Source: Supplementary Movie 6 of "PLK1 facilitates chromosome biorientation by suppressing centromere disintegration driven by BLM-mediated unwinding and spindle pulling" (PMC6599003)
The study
The authors block PLK1 in cultured human cells with the inhibitor BI2536, follow the chromosomes through mitosis, and test whether two DNA-acting proteins, the helicase BLM and the translocase PICH, influence what happens.

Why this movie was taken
It belongs to a set of three (Movies 4-6) comparing BI2536-treated RPE1 cells (hTERT-immortalised, human) given control, PICH or BLM siRNA. The file has no individual caption; from the order in the text this is probably the BLM siRNA condition, but PICH siRNA cannot be excluded. Cells were synchronised with thymidine and released before the inhibitor was added. The single grey channel is DNA, stained with SiR-DNA, in widefield time-lapse. The printed clock runs from 00:00 to 06:11, read as h:min, which gives about 7 min per frame over 54 frames. There is no scale bar in the frames shown.

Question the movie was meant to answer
With PLK1 inhibited and this protein depleted, how do the chromosomes of cells entering mitosis arrange themselves, and how does that arrangement change over time?

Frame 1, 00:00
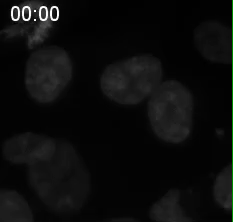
These are RPE1 cells approaching mitosis, with only their DNA visible through SiR-DNA. Normally chromatin condenses in prophase, the nuclear envelope breaks down, and spindle microtubules capture each chromosome at its kinetochores. Sister chromatids then attach to opposite poles and gather at the metaphase plate, while the spindle checkpoint delays anaphase until attachment is complete. PLK1 supports centrosome maturation, bipolar spindle assembly and stable kinetochore attachment, and in other work its inhibition typically arrests cells in prometaphase, often with monopolar spindles. PICH, a translocase, and BLM, a helicase, act together on DNA threads linking sister centromeres in anaphase. The experiment asks whether removing one of them, probably BLM here, changes how chromosomes arrange themselves, and keep that arrangement, without PLK1 activity.

Nearly all the cells are still in interphase: their nuclei have smooth, intact outlines and dim, diffuse chromatin, with darker areas that are probably nucleoli. The two adjoining central nuclei show no individual chromosomes. After thymidine release they are plausibly in G2, but DNA stain alone cannot establish that. One cell at the upper left edge differs: its DNA is brighter and ragged, suggesting condensed chromosomes already in mitosis, although it is partly out of view and a dying cell remains possible.

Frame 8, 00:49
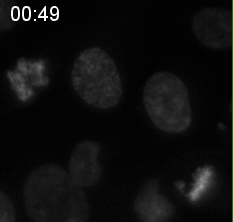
Cells are entering mitosis one after another, so neither the inhibitor nor the depletion blocks chromosome condensation or nuclear envelope breakdown here. In the left-hand cell, chromatin turns granular, then resolves into threads by 00:42. By 00:49 its smooth nuclear outline is gone and the chromosomes have drawn into a ragged cluster, so the envelope probably broke down within those minutes. The left of the two central nuclei is now becoming granular, supporting late G2 at the start; its neighbour remains interphase.

The lower-right cell is further on. Its chromosomes form a hollow ring at 00:35, as in early prometaphase when they surround the forming spindle, and by 00:49 a dense, plate-like bar with a small group left to one side. A ring tipped edge-on could mimic a plate, but the compact bar more likely reflects congression on a bipolar spindle, with the outlying chromosomes not yet stably bioriented. Residual PLK1 activity could contribute; whether this alignment lasts is the test.

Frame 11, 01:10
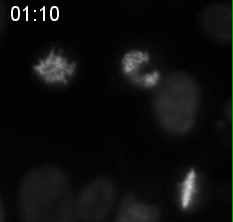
The lower-right cell completes chromosome alignment: its outlying group has joined the plate by 00:56, and the plate then narrows and turns slightly, probably as the spindle rotates. A narrow bar lasting 21 minutes favours a bipolar spindle over an edge-on ring. Congression is therefore possible here despite the inhibitor. Sisters have not separated, but it is too early to call this an arrest.

The left-hand cell is in prometaphase. Its chromosomes form a hollow rosette with arms pointing outward, as expected when kinetochores are drawn toward central microtubules while arms are pushed outward, and by 01:10 the hollow has largely filled. This could be a monopolar spindle or a bipolar one viewed along its axis.

The left central nucleus shows condensed threads and an indented side at 00:56, perhaps where centrosomal microtubules press in. By 01:03 its outline is lost, so its envelope probably broke down between. The chromosomes now form a curved mass, possibly around the forming spindle. Its neighbour remains in interphase.

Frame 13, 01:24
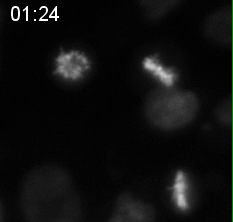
The central cell has gathered its chromosomes quickly. The curved mass closes toward a ring with a clump at one end by 01:17, and by 01:24 it is a dense bar with a few arms projecting, roughly 21-28 minutes after its envelope probably broke down. Kinetochores are probably congressing between two poles, although a ring tipping edge-on could produce part of so abrupt a change. If the bar persists, this is a second cell able to align despite the inhibitor.

The left-hand cell becomes a rounder, more even rosette whose centre has reopened, so the earlier filling was not a lasting step. Its width is close to the length of the two bars, which fits a plate seen along the spindle axis, but a monopolar rosette remains possible.

The lower-right cell keeps its plate while turning and broadening slightly, with a thin projection, probably a chromosome arm. Its sisters remain together 35 minutes after the bar formed, suggesting that anaphase is still restrained. The central neighbour remains in interphase.

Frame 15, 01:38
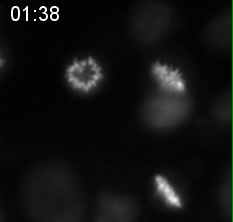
The lower-right cell keeps its chromosomes aligned while the whole plate turns by roughly 30 to 40 degrees, probably with the spindle inside it. The plate loosens slightly at 01:31, then is compact again by 01:38 with the projecting arm no longer visible. The bar has now lasted about 49 minutes without sister separation. That is long for metaphase in unperturbed RPE1 cells, so anaphase is probably delayed, perhaps by checkpoint signalling from weak attachments.

The central cell's bar broadens and its arms splay mainly to one side, with no second DNA mass to suggest anaphase. Its plate may be tilting toward the viewer, or its chromosomes may be losing alignment; its length barely changes, so tilt is plausible.

The left-hand cell's chromosomes clear further from the centre into a distinct ring with arms pointing outward. Its width still matches the bars' length, so a ring-shaped plate seen along the spindle axis remains plausible, but a monopolar rosette would look much the same.

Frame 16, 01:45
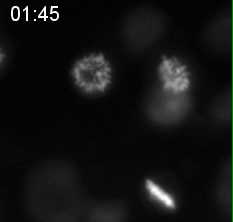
The lower-right cell tightens its metaphase plate rather than losing it. The bar is thinner, brighter and more even than at 01:38, has turned only slightly further, and shows no separating sisters about 56 minutes after it formed. The spindle is probably holding bioriented chromosomes under balanced pull, although a more exactly edge-on view would also thin and brighten the plate. Anaphase remains delayed.

The central cell's chromosomes spread into a broad, dimmer oval with individual arms visible and thinner DNA toward the middle. Its long axis changes little while its width grows, which strengthens the idea that the plate is tilting toward the viewer as the spindle rotates. Partial loss of alignment is still possible, and a return to a narrow bar would favour tilt.

The left-hand cell's ring thickens, especially on the side facing the central cell, leaving a smaller, off-centre hollow. Chromosomes may be shifting inward, or the ring may be tilting; its spindle geometry remains unresolved.

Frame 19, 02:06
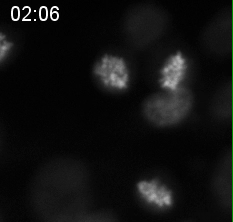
The lower-right cell no longer shows a tight metaphase plate. Its bar stays thin through 01:59, becoming only a little uneven, then within one 7-minute step broadens to a dimmer oval with separate arms, about 1.7 times as wide but no shorter at 02:06. With no two DNA masses, this is not visible anaphase. Either the spindle has tipped the plate toward the viewer, or weakly held chromosomes are leaving it, as imperfect attachment without PLK1 would predict; the abruptness and unchanged length lean toward tilt, and a return to a thin bar would support it.

The central cell gives a precedent: its broad oval turns and narrows again, so spindle rotation probably explains much of its earlier spreading. The left-hand cell's hollow partly fills, reopens at 01:59, then is lost in an uneven oval, suggesting a tipping ring, though its polarity remains unresolved.

A cell with bright, clumped chromosome arms comes partly into view at the upper left edge. It is probably the condensed cell that left there earlier, which would support prolonged mitosis over death, but its identity was not followed. The central neighbour is still intact; its sharper chromatin texture may be early condensation or simply better focus.

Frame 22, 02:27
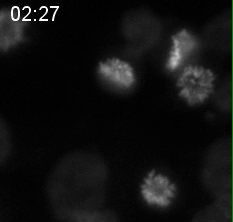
The central neighbour enters mitosis, so its sharper texture at 02:06 was probably early condensation. By 02:13 its nuclear outline is gone and its chromosomes form an open ring, probably around the assembling spindle; by 02:27 this has become a rosette with radiating arms and a largely filled centre.

The left-hand cell's oval narrows to a thick band with one sharp side by 02:20, then broadens again. Its long axis hardly changes meanwhile. This weakens the monopolar reading: its ring was probably a plate seen along the axis of a bipolar spindle that keeps rotating, although it has not yet appeared as a truly narrow bar.

The lower-right cell does the reverse, its former plate opening into a disc and then a rosette with a paler centre. The disc is no wider than the bar was long and its total DNA signal is unchanged, so a tipped plate explains it well without scattering; spindle collapse is not excluded. Its sisters show no visible separation 98 minutes after the bar formed.

The central cell re-forms a bar, then by 02:27 shows a thin bright edge with a dimmer sheet to one side. The plate is probably bent or partly tipped; chromosomes leaving it, or an obliquely viewed anaphase, cannot yet be excluded.

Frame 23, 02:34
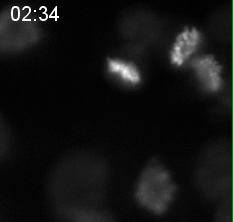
The left-hand cell swings its chromosomes from a broad oval into a narrow, bright bar, the first it has shown. The bar is as long as the oval and the earlier ring were wide, and chromosomes are unlikely to gather from a scattered state that fast and that completely, so this is probably a plate that already existed on a bipolar spindle and has rotated edge-on.

The central cell's thin edge and dim sheet resolve into one oval with distinct arms and a paler middle. This argues against the anaphase I left open at 02:27 and fits a single ring-shaped plate seen obliquely, still unseparated 70 minutes after its first bar.

The central neighbour's rosette becomes a dim sheet with a brighter outer edge, much as the central cell looked one frame ago. About 21 minutes after its envelope was lost, its chromosomes probably form a tipped ring or young plate, though its spindle polarity is unproven.

The lower-right cell's rosette becomes a larger, dimmer oval, but defocus prevents distinguishing tilt from chromosome scattering.

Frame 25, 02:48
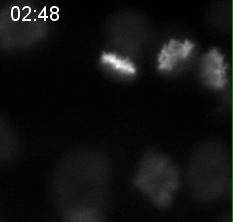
The left-hand cell is holding its chromosomes in alignment. Its bar persists through all three time points, rocks by only about 10 degrees and becomes slightly thinner and straighter, so balanced pull from two spindle poles probably keeps its chromosomes at the equator. Its sisters show no separation.

The central cell stays in mitosis without a tight plate in view. Its oval turns, opens into a ring by 02:41, then becomes a broad, notched sheet with the hollow partly filled. An obliquely viewed ring explains much of this, but the notch suggests unevenly packed or bent chromosomes, so some misalignment is possible. This cell and its neighbour move apart, but their DNA came from separate nuclei, so this is not anaphase.

The neighbour keeps its sharp outer edge and dim inner side, consistent with a tilted young plate.

The lower-right cell's DNA grows broader and more lobed, still without a bar. Scattering is now somewhat more plausible, although defocus still limits that reading.

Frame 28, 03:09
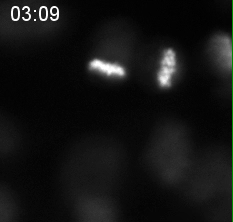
The central cell returns its chromosomes to a compact bar, which favours my reading that its earlier spreading was mostly plate tilt. Its notched sheet narrows by 02:55 while turning. At 03:02 it is two offset, end-to-end lobes, one with a paler middle, and by 03:09 a single, brighter bar. A ring-shaped plate twisting toward edge-on would do this, although some stray chromosomes may also have re-congressed. The lobes lie along the plate and rejoin, so they are not separating sisters; the cell remains in mitosis 105 minutes after its first bar.

The left-hand cell keeps a narrow plate, now for about 35 minutes, rocking only slightly. Bipolar attachment therefore seems durable here without full PLK1 activity, yet anaphase still does not start, perhaps because checkpoint signalling persists.

The neighbour's sheet narrows at 02:55, then becomes a rounded, blurred disc, probably its plate turning again, before it partly leaves view. The lower-right cell is too defocused to judge alignment or mitotic state.

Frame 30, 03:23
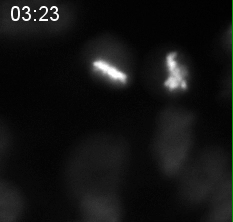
The central cell is losing the even order of its plate. By 03:16 one end of the bar opens into two roughly parallel strands that stay joined at the other end. By 03:23 the DNA is a crooked mass, narrow at one end and broad at the other, with a small clump set off to one side. The strands never become two separate masses, so this is not anaphase. A bent ring seen obliquely could produce the fork, but simple tilt of a flat plate explains the lopsided shape and clump poorly. Some chromosomes have therefore probably slipped from the equator, which weakens my 03:09 reading that tilt explained most of the spreading. Weak kinetochore attachment, or cohesion tiring about two hours after the first bar, are both possible causes.

The left-hand cell keeps a tight plate, now for about 49 minutes, while turning it by some 10-20 degrees. Its spindle still balances pull without starting anaphase, so plate stability differs between these cells.

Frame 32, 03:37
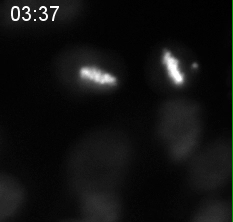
The central cell restores a compact plate but leaves at least one small piece of DNA behind. By 03:30 its crooked mass is a tight bar, with a faint speck just beside one end. By 03:37 the speck lies well off the plate face, more than half a plate length away, probably near a spindle pole. Such fast recovery means I overstated general slippage at 03:23; a bent, tilted plate explains most of that shape, though the off-plate clump may have been this material. The speck could be a chromosome losing a stable attachment and being drawn poleward, as weak kinetochores without PLK1 would allow, or a lone chromatid or fragment. The rest remain unseparated 133 minutes after the first bar.

The left-hand cell still holds its plate after about 63 minutes, but by 03:37 it has swung back by roughly 10 degrees and become slightly broader, dimmer and grainier. Slight tilt is the simplest reading; early loosening is possible, and no sisters separate.

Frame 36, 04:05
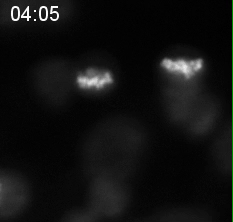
The central cell has probably brought its stray DNA back to the plate. The speck moves closer to the plate face at 03:44 and is no longer separate by 03:51, when the bar is tight and even. This makes a whole chromosome regaining attachment and congressing more likely than the fragment I left open at 03:37, although it could have left focus or be hidden by the plate. The order does not last. At 03:58 a small knob juts from the face where the speck had been, and by 04:05 the plate is uneven, with a wedge bulging from its opposite face. The plate also turns by about 60 degrees, so tilt may contribute, but local slippage of weakly held chromosomes is plausible. Sisters remain unseparated 161 minutes after the first bar.

The left-hand cell's plate broadens at nearly constant length, with a dimmer cluster along one face. A tipped ring would look like this, but early loosening remains possible. Anaphase has not begun about 91 minutes into its lasting alignment.

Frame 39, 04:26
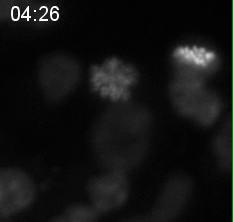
The left-hand cell's long-held plate turns abruptly out of its edge-on view. It is still a compact bar with a dim fringe at 04:12, but by 04:19 it is a round, dimmer rosette with arms pointing outward, and it stays so at 04:26. So rapid and symmetrical a change is most simply the spindle swinging its axis toward the viewer, which supports my tilt reading of the fringe at 04:05. Tilt may not be the whole story: by 04:26 the rosette is roughly a quarter wider than the bar was long, and its centre is largely filled. Defocus could add width, but chromosomes may also be loosening, or the spindle collapsing; a return to a narrow bar would favour tilt.

The central cell keeps an uneven plate. Its wedge broadens, one half opens around a darker gap at 04:19, and by 04:26 it is a compact, ragged band. A bent ring twisting in view fits, with local slippage still possible. Its sisters remain unseparated 182 minutes after the first bar.

The lower-right cell, now beside the central one, shows a large, dim, smooth mass of two joined lobes without visible arms. It may have re-formed a misshapen nucleus without segregating its chromosomes, or its chromosomes may be blurred by defocus; the lobes do not part as daughter nuclei would.

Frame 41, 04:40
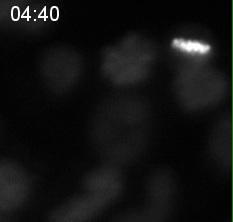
The central cell restores a tight metaphase plate more than three hours after first forming one. Its ragged band narrows at 04:33 and by 04:40 is a straight, bright bar, about three-quarters as thick and equally long, with no stray DNA in view. A bent ring turning edge-on explains most of this, so the gap and wedge I described up to 04:26 were probably not lasting slippage, although a few loose chromosomes may have re-congressed as well. The spindle therefore still balances pull on the kinetochores, and cohesion still holds: the sisters remain unseparated 196 minutes after the first bar. Anaphase is probably still restrained by checkpoint signalling, but DNA stain cannot show that.

The left-hand cell's rosette spreads further while its arms are still discernible at 04:33, to about 1.2-1.3 times the old bar's length in both directions. Tilting a rigid plate cannot make it wider than it is long, so chromosome loosening, spindle collapse or flattening of the cell now looks more likely than tilt alone, although blur adds some width. By 04:40 it is too far out of focus to judge.

The lower-right cell's two lobes draw into one rounded mass by 04:40, so they were not separating daughter nuclei.

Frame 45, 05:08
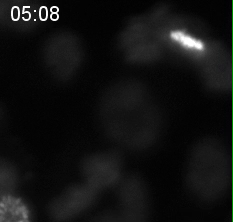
The central cell keeps its metaphase plate under tension, although the order wavers along its length. One end kinks out of line at 04:47, that end stays broad through 05:01, when a small knob juts from one face, and by 05:08 the bar is narrow again, turned by roughly 15 degrees. A few weakly attached chromosomes may have slipped and re-congressed, or a bent plate may have twisted in view. The excursion is milder than those at 03:23 and 04:05, and no DNA is left well off the plate. Sisters remain unseparated 224 minutes after the first bar, so both spindle force balance and cohesion are probably holding while anaphase stays restrained.

Another cell comes into view at the lower left corner with granular, condensed chromatin and a ragged edge. It is probably in late prophase or an early prometaphase rosette, but its earlier history is unseen.

The left-hand cell shows no return to a bar; its dim, lobed mass stays wider than its plate was long. This keeps loosening, spindle collapse or cell flattening ahead of simple tilt, although defocus prevents choosing between them.

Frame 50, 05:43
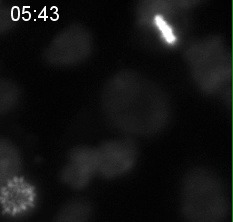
The central cell is holding its chromosomes at the equator more firmly than in the last few intervals. Its plate is slightly wider and knobbly at one end at 05:15, then tightens while turning by about 35 degrees, and by 05:43 is a straight, even bar with no stray DNA in view. The spindle probably rotates as a unit while opposing pulls on sister kinetochores stay balanced, although a more exactly edge-on view would also smooth the plate. Sisters remain unseparated 259 minutes after the first bar, so cohesion survives this long arrest and anaphase is still restrained, plausibly by the checkpoint.

The lower-left cell is now clearly in mitosis: its granular mass resolves into a rosette, with arms pointing outward and a paler centre by 05:43. This rules out the late prophase I left open at 05:08, at least by now. The rosette is only slightly wider than the central plate is long, so it could be a monopolar arrangement or a ring-shaped plate seen along a bipolar spindle's axis.

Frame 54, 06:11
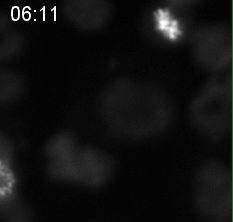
The central cell loosens, tightens and loosens its plate again, without losing overall alignment or entering anaphase. The even bar at 05:43 is broader and knobbly by 05:50, narrows by 05:57-06:04 with small projections, then at 06:11 is a ragged band about a third wider than at 05:43, with arms and gaps showing. Earlier spreads like this reversed, so a tilted or bent plate is the simplest reading, but slippage of weakly attached chromosomes is possible and the movie ends before recovery could show. Sisters remain together 287 minutes after the first bar.

The lower-left cell keeps a rosette, its centre more filled at 05:50 and clearer at 05:57, before moving partly out of view; its spindle geometry stays unresolved.

Overall, one cell here repeatedly restores its plate for hours despite the inhibitor, while two others held plates for over an hour before opening into rosettes. In Movie 4, probably the control siRNA, a cell forms a plate but sheds chromosome clumps to both sides within about 20 minutes and has lost the plate within about an hour. The contrast fits a protein that undermines alignment when PLK1 is off, but it rests on very few cells.

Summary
In mitosis, kinetochores attach sister chromatids to opposite spindle poles, balanced pull brings them to the equator, and cohesion resists until the checkpoint permits anaphase. Here RPE1 cells under PLK1 inhibition enter mitosis one after another. The left-hand cell loses its nuclear outline by 00:49, the central cell by 01:03 and its neighbour by 02:13.

The lower-right cell forms a plate by 00:49 and keeps it narrow until 01:59. It opens into a disc no wider than the plate was long (02:06-02:27), probably by tilt, then becomes a large, dim mass, two-lobed by 03:51-04:26. The left-hand cell passes through rings and ovals, holds a bar from 02:34 to about 04:12, and opens into a rosette at 04:19 that grows wider than the bar was long. The central cell aligns by 01:24, about 21-28 minutes after its envelope probably broke down, then loosens and re-forms its plate repeatedly until 06:11. A neighbour and a lower-left cell show ambiguous sheets or rosettes. No anaphase is visible in any cell that can be followed, so sister separation is probably restrained, plausibly by checkpoint signalling; exit from mitosis without division is possible in the lower-right cell.

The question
The movie answers partly. Chromosomes first form rings or curved masses, then at least three cells gather them into plates: lower-right (00:49-01:59), left-hand (02:34-04:12) and central (from 01:24, restored at 03:09, 04:40 and 05:43). Alignment is therefore possible and can last, most clearly in the central cell, but it fluctuates. In Movie 4, probably the control, a plate formed by 01:03 has chromosome clumps on both sides by 01:24 and is gone by about 02:06. No cell here visibly throws off two-sided clumps like that; the central cell loses one speck and regains order. This fits the depleted protein undermining alignment when PLK1 is off. In Movie 5, probably PICH siRNA, one cell also holds a plate for over two hours before opening into a rosette. Limits remain: few cells, siRNA identities inferred from file order, no proof of depletion, and a DNA stain in widefield that separates tilt from real loosening only when size helps.

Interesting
First, the plates turn repeatedly, as when the left-hand cell goes from ring (01:38) through ovals to bar (02:34). In other work, acute PLK1 inhibition raises cortical NuMA and dynein in metaphase (PMC6240335), so altered or excess cortical pulling is one possible cause. I am fairly confident of rotation, not of its cause. Three-dimensional imaging of tubulin, centrosomes and cortical dynein, with and without inhibitor, would test it.

Second, a small piece of DNA lies off the central plate at 03:30, is furthest away at 03:37 and is no longer separate by 03:51. One chromosome may have lost its attachment and regained it, although it could have left focus. My confidence is moderate; labelled centromeres and poles would distinguish a chromosome from a fragment.

Third, sisters in the central cell stay together for 287 minutes after its first bar, about 310 after its envelope broke down. This may need no special explanation: RPE1 cells arrested with a CENP-E inhibitor that did scatter took 362±62 minutes from envelope breakdown (PMC3149067). PLK1 inhibition could also help by retaining arm cohesin, which PLK1 normally helps remove (PMC1524732). This is a guess. Chromosome spreads, and timing against MG132-arrested cells with active PLK1, could test it. By contrast, the left-hand and lower-right cells lose their plates earlier; filming them through focus would show whether they scatter, flatten or exit.

